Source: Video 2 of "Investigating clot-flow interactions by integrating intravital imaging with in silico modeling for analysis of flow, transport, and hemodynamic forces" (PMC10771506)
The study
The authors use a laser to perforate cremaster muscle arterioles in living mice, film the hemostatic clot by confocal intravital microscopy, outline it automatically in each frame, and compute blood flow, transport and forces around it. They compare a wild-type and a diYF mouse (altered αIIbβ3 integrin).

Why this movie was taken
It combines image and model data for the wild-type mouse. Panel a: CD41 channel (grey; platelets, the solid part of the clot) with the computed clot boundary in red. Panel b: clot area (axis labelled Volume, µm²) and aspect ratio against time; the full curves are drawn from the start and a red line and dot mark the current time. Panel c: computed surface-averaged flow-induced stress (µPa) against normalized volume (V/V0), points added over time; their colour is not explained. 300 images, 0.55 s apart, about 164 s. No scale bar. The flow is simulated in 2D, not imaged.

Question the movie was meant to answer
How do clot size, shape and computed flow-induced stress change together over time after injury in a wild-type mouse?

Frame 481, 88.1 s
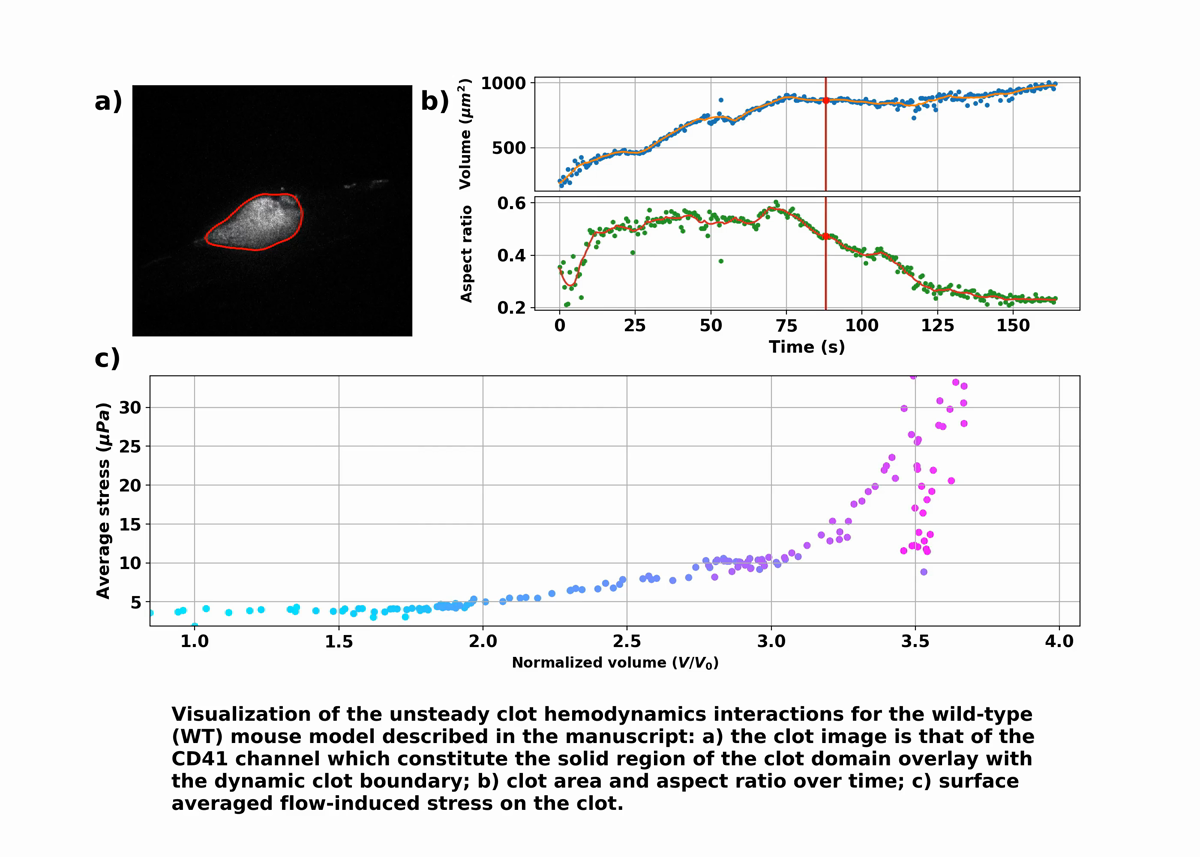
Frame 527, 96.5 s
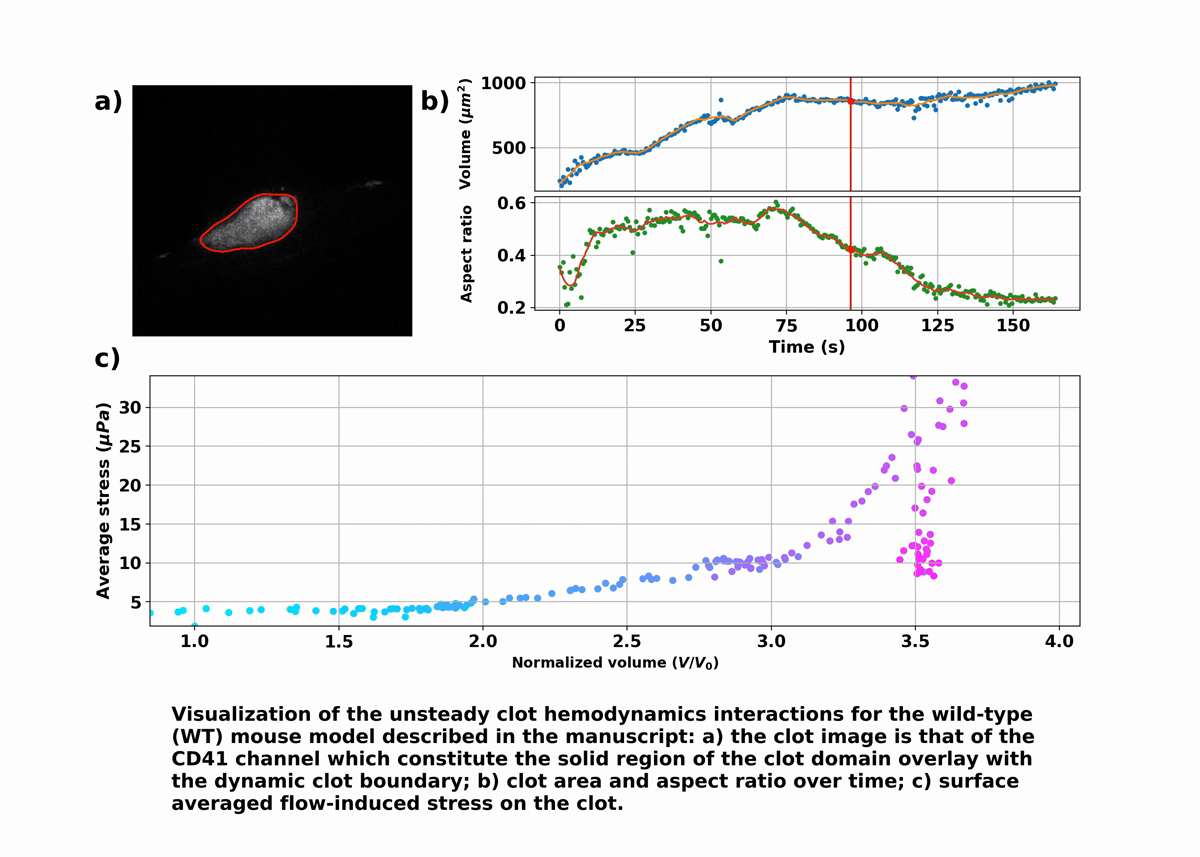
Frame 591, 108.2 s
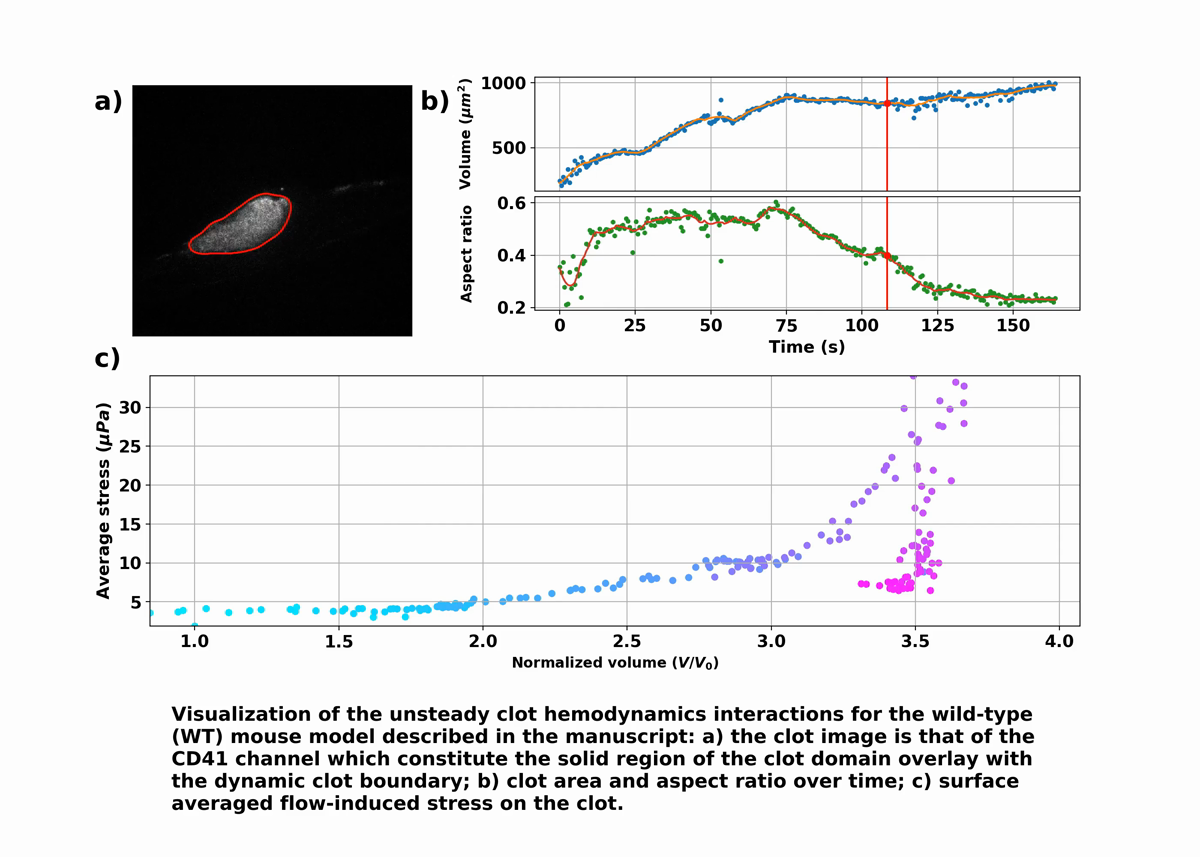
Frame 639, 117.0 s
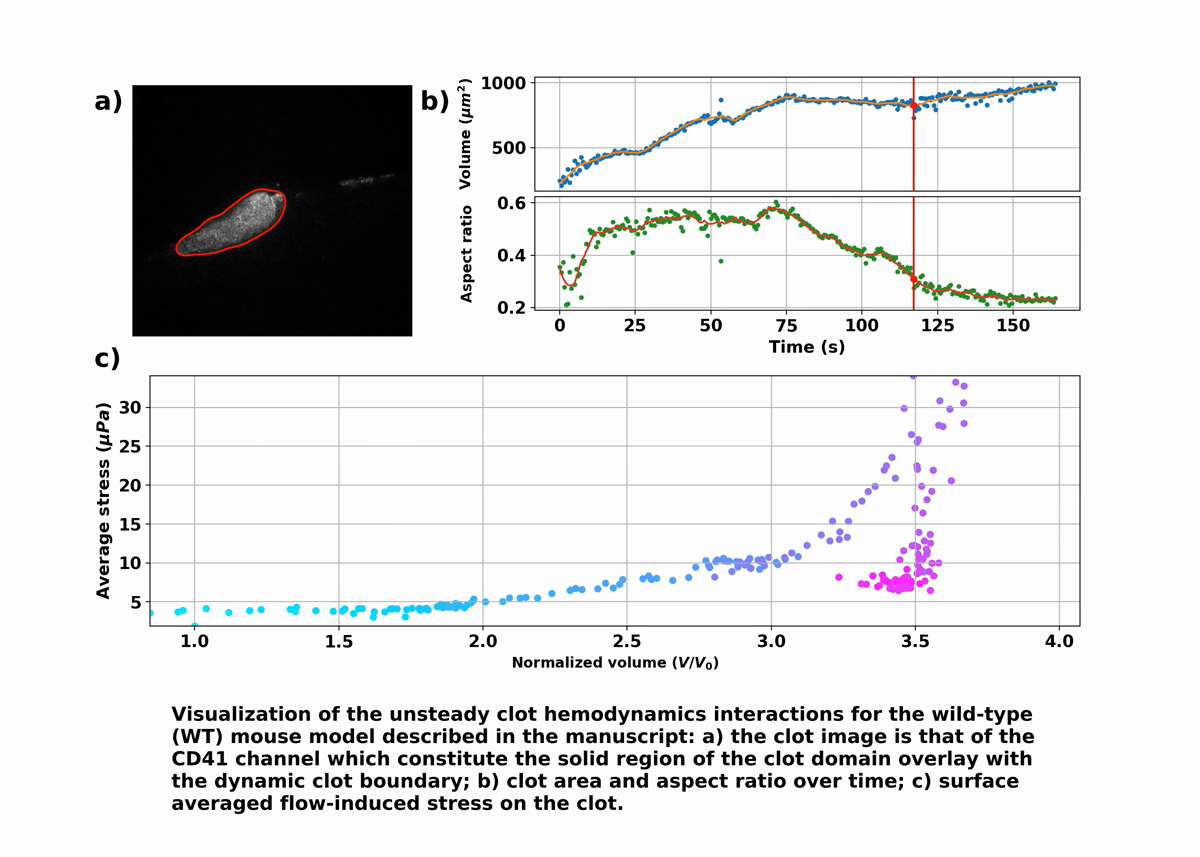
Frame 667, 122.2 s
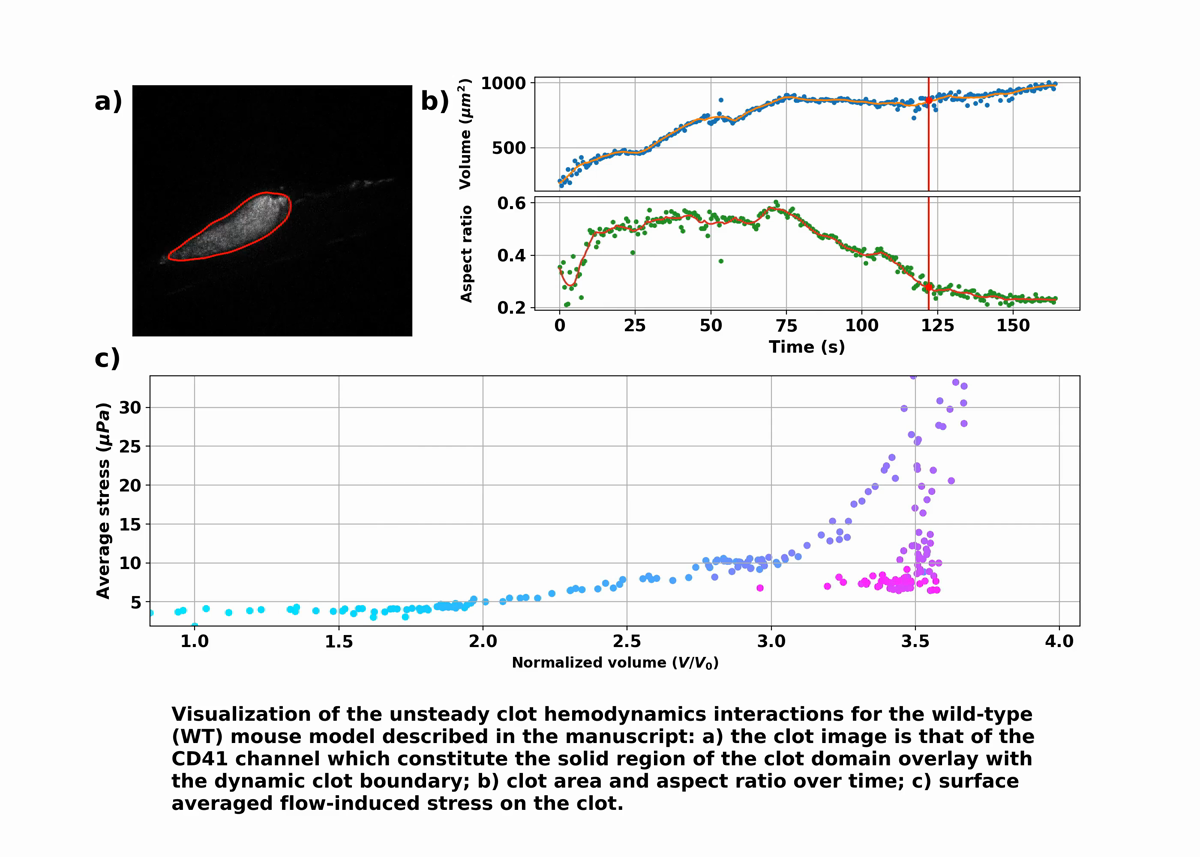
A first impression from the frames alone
The plug flattens at least as fast under low modelled stress as under high stress. Seen: aspect ratio falls from about 0.54 to 0.47 between 78 and 88 s, while plotted stress drops from about 30 to 12 µPa. After a stall it falls from about 0.40 to 0.28 between 108 and 122 s, when stress is only about 6.5–8.5 µPa. The later fall is no slower (about 0.12 in 14 s against 0.07 in 10 s) at a fraction of the load. Inference: a soft mass of fixed stiffness yielding to mean surface stress should slow as the load is shed. Either the plug weakened, flattening is driven from within (contraction or platelet exchange), or the 2D mean stress misses the force that matters, such as pressure drop or local tip shear. This weakens the simple 'flow flattened it, then relieved itself' reading. The tissue shift near 117 s and tip segmentation add uncertainty to the later rate.

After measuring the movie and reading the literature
Plug keeps stretching after modelled blood-flow load falls
In one normal mouse, a wound-sealing platelet plug went on thinning and lengthening downstream at an undiminished pace after its computed flow load had fallen two- to three-fold, but that load is calculated from the plug's own shape with a fixed assumed inflow, so the mismatch may say more about the model than about the clot.

What cannot be tested comes first: there is one wild-type plug, the single comparison (diYF) plug does not show the effect (0 of 1), and neither real flow after injury nor clot material was measured. The cause is therefore open.

A platelet plug in a punctured arteriole grows into the lumen until about 75 s, then becomes long and low. The authors read this as load peaking, the plug yielding, and yielding relieving the load. The first reader noticed that shape change does not slow once the load is gone.

The observation holds in this plug. Plotted aspect ratio drops from 0.55 to 0.47 between 78 and 88 s as stress falls from about 28 to 12 µPa, stalls near 0.40, then reaches 0.28 by 122 s at 6.5-9 µPa. Outline rates are -1.57 %/s early and -2.31 %/s late, a difference of -0.75 with interval -1.15 to -0.31. A fixed extravascular spot moves only 1-2 pixels, and texture inside the plug stretches along the vessel, against almost zero in a rigid null.

Three things narrow it. Thinning by minor axis is unchanged; the late excess is lengthening. One thickness measure thins more slowly late, and the strictest threshold removes the aspect-ratio excess. Interior stretch is low at 78-88 s but already comparable at 88-98 s and largely persists through the stall, so there is no distinct late soft phase; outline lengthening beyond it leaves room for platelets added at the tip.

Does this reveal weakening or an inner drive? Not securely. Modelled stress is computed from the outline with fixed pre-injury inflow in an unbranched 2D vessel. At large protrusion growth and decline limbs nearly coincide, though not at small protrusion. Stress is thus mainly a gauge of blockage, dominated by pressure. Tension in the tail, shear times length over thickness, may have changed less (inference). Contraction fits poorly with the near-steady core during late lengthening. Softening would require re-stiffening by 140 s at the same stress.

The paper plots the ingredients on one time axis but does not discuss the late phase, and says viscous and yield behaviour were not addressed. Viscoelastic-fluid models of thrombi already exist. What is left as new is a rate-versus-load caution about 'yield then relief' in one plug, not a mechanism.

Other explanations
1. Plug weakens (bond turnover, softening). For: lengthening rises as modelled stress falls. Against: texture stretch at 107-122 s is no clearer than at 88-98 s, so no special soft phase; deformation slows to -0.43 %/s at 140-160 s at unchanged stress of about 7.8, requiring re-stiffening. About 15%.

2. Contraction or consolidation. For: P-selectin core shrinks from about 195 to about 140 µm² just after 75 s (Fig. 5). Against: core partly recovers and is near-steady while late lengthening runs; contraction should shorten the plug; CD41 area is flat then rises. About 10% as main late cause.

3. Platelet exchange. For: CD41 in the head falls (267k to 163k, 78-122 s) and in the tail rises (40k to 91k); late outline length (1.3-1.4 %/s) outpaces interior texture stretch (0.8-1.0), leaving room for tip addition. Against: interior texture itself moves. Bleaching and display scaling uncontrolled. About 40% contributory, 10% sole.

4. Drift or tip segmentation alone. Against: spot shift 1-2 px, texture stretch above the rigid null. For: strictest threshold removes the late excess, and Fig. S11 shows the tail is where outlines vary, though on another clot. About 10%; it probably inflates the late excess.

5. Mean pressure or shear staying high. Against: both fall in Fig. S6. Local peak force cannot be tested.

6. Delayed creep after the peak load. For: interior stretch switches on after the peak and then continues. Against: outline stall, then re-acceleration. About 20%; overlaps with the best account.

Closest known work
Nearest: PMC10771506 (source, opened): same movie and curves; attributes flattening to load and its relief; no rate analysis. Left as new: the rate-versus-load comparison, the split into thinning and lengthening, and interior stretch, in one plug.
PMC10275038 (opened, passages): computational model of thrombus as a viscoelastic fluid with bonds forming and breaking, so rate need not track load; simulated, no in vivo strain rate.
PMC7596481 (opened, passages): growth and contraction-driven shrinkage of clots in microfluidic stenoses; not elongation.
PMC5576334 (opened, passages): DiYF thrombi are loose and easily washed away; agrees with the diYF contrast, no shape rates.
PMC9192180 (abstract only): wall-adherent clots contract after flow stops; they shorten.
Source ref. 34 (yield points from clot geometry) seen only as described in the source; it could be closer than any of these.

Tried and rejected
Rejected: a special fluidised phase at 107-122 s (my own earlier reading), because texture stretch at 88-98 s (0.67-0.83) and in the stall (0.35-0.96) overlaps the late value (0.79-1.00). Drift as main cause. Tip capture alone (rigid null about 0). Mean pressure staying high. Contraction timed to the late phase.
Against or unresolved: slower late thinning by one thickness definition and at all thresholds, AR excess lost at threshold 65; stress not single-valued at low protrusion; diYF 0 of 1; stall window has 3-7 texture pairs, so it is imprecise; in 5 s sub-windows thinning is bursty, e.g. -0.22 at 83-88 s. CD41 mass balance inconclusive. Integer-pixel tracking was too coarse.
Cannot be run here: measured flow, local or tip force, blebbistatin, more wild-type plugs. Literature searches found no strain-rate-against-load report; only openly licensed titles and abstracts were searchable.

